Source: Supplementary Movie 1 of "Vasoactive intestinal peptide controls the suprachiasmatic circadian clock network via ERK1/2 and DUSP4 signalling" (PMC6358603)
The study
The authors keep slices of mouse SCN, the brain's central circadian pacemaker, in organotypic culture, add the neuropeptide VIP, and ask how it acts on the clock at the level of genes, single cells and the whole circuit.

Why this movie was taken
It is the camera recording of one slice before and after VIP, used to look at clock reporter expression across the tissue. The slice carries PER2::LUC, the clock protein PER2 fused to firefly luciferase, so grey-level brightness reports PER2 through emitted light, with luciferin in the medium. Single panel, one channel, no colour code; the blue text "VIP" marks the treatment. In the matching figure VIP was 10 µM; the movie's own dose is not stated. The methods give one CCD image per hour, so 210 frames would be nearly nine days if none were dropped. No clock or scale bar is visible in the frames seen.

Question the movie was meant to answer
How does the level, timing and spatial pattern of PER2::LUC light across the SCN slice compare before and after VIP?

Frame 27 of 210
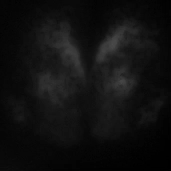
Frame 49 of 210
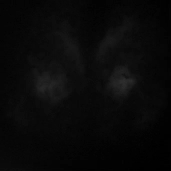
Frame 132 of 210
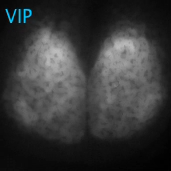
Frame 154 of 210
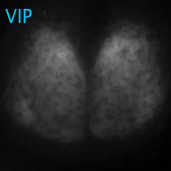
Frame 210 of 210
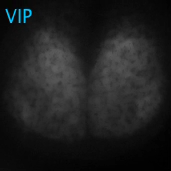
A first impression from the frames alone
A travelling daily wave gives way to two alternating territories with a quiet zone between them. Frames: before VIP the kymograph shows bright bands tilted continuously from dorsal to central tissue. Later it shows alternating dorsal and central blobs separated by a strip that barely oscillates. Dorsomedial foci stand out at 154-156, 174-180 and 198-204, and central-medial tissue at 144, 168 and 192. Notes give a delay of about 7-11 frames, so this is not exact antiphase. Inference: the strip could be a real low-amplitude boundary where opposing coupling inputs cancel, or only optical mixing of light from both territories. An abrupt phase step would imply two coupled populations, and a smooth gradient a steeper wave.

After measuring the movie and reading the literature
VIP splits the brain clock into opposed zones
In one slice of the brain's clock given the neuropeptide VIP, a patch near the top of each half came to peak many hours out of step with the rest, with a thin strip between them where the daily rhythm almost vanished.

Two tests are missing. There is no vehicle movie, so VIP as the cause of the regional split is inferred, and single cells are not resolved, so the state of cells in the quiet strip is unknown.

Before VIP, each nucleus lights up as one wave moving from the cleft side to the centre in about two hours, with tightly grouped phases (r 0.97). Afterwards, in frames 138-210, free of saturation, 2 of 2 nuclei in this one slice hold two territories. A dorsomedial patch peaks near frames 152-154, 176 and 200; the core near 143, 168-169 and 193-194.

Peak time jumps across the border by 14-15 frames in the first cycle and 11-16 in the second, but only 7-9 in the third. Border tissue thus starts near antiphase and drifts out of it. On the right line relative amplitude falls from 0.21 to 0.03 and recovers to 0.29. Before VIP that strip oscillated strongly, so it is not cell-poor. A step fits better than a gradient in 4 of 4 profiles, but that gradient was not allowed to lose amplitude, and one profile visibly crosses gradually. The first reader's picture holds; the abrupt step is favoured, not proved.

The dorsal patch runs faster (23.6 and 24.4 h) than the core (25.3 and 25.5 h); intervals separate within each nucleus, narrowly on the right. Three cycles of one slice are limited evidence.

Why the strip is quiet is open. Modelled blur predicts 2-6 px, against 11 and 16 px seen, and the strip is poorly described as a sum of its neighbours. Yet edges after VIP were less sharp in places, deep scatter is unmeasured, and interleaved opposed cells would look the same. My test for intermediate-phase cells failed its control.

A second slice, reporting calcium, gives partial support: the dorsal band is at least 5 h late in 6 of 6 strips, with a dip in 5 of 6, but an abrupt flip at a near-zero node in only 1 of 6.

The paper reports a disrupted, redirected wave and a barely oscillating dorsal tip. Fig. 1c shows the alternation and Fig. 1i a minority of opposite-phase regions, unlocated. It names no territories, strip or regional periods that I found. The nearest opened paper, PMC9578605, shows a fast medial region in forskolin-treated rat slices. What remains new is the early large split and the quiet strip after VIP in mouse.

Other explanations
1. Optical mixing alone across a sharp border: predicts a phase flip at zero amplitude (seen), but a strip 2-6 px wide (11 and 16 seen) and a good two-source fit (not found). Scatter from deep tissue was not measured. 20% as the whole explanation.
2. Cells in the strip intrinsically weak or arrested: fits strip width and the poor mixing fit; single cells are not resolved, and my fine-structure test failed its positive control. 20%.
3. Steep smooth gradient: rejected if rhythm is sustained; not rejected if cells along it are weak. For it: left x=66-72 and 5 of 6 calcium strips. 15%.
4. Rotating wave: singular points occur, but their number falls with smoothing (10, 6, 4, 2 at sigma 2, 3, 4, 5), as a noisy amplitude node would give. 5%.
5. Drift, saturation or display: shifts small, no saturation after frame 122, mirror-like in both nuclei. Under 5%.
6. Medium disturbance or ageing, not VIP: vehicle ensemble traces keep high amplitude in Fig. 1a, but vehicle images were not available, so regional timing under vehicle is unknown. 10%.

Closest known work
Nearest: PMC9578605 (opened). Rat Per2::dLuc horizontal slices; forskolin uncovers a fast caudal-medial region (22.7 h) against a slower remainder (24.1 h), with phase spread growing over cycles. It cites coronal work from the same group placing a short-period region dorsomedially, where the wave begins; I did not open that paper. Same: fast medial patch, slower rest, after a drug that raises cAMP, a pathway VIP also uses. Left as new: mouse, VIP, a split already large in the first cycle, and a near-zero strip between territories.
PMC3666084 (passages): Gq-DREADD activation desynchronises SCN cells, lengthens periods and changes the luminescence path; no node in the passages read.
PMC5557852 (passages): sharply demarcated phase regions in long-day horizontal slices, lowest amplitude in the central oval; other cause and geometry.
PMC9543151 (passages): bimodal shifts after a 6-h light delay; other stimulus, smaller shift.
PMC12915189 (passages): VIP on SCN slices; no regional split in the passages read.

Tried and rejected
Drift and saturation as causes. Gradient model with sustained rhythm. Pure blur, one- or two-part point-spread function. Strip as a weighted sum of the two territories with quadratic and quartic trends: near 1 inside the territories, poor in the strip. Fine-structure test for intermediate-phase cells: failed its own control, discarded. Spiral wave: singularities not stable to smoothing. CRE-Luc in Movie 2 unusable after VIP from display saturation (about 95% of pixels at the sampled frames 180-210). Not possible here: vehicle images, raw single-cell traces.

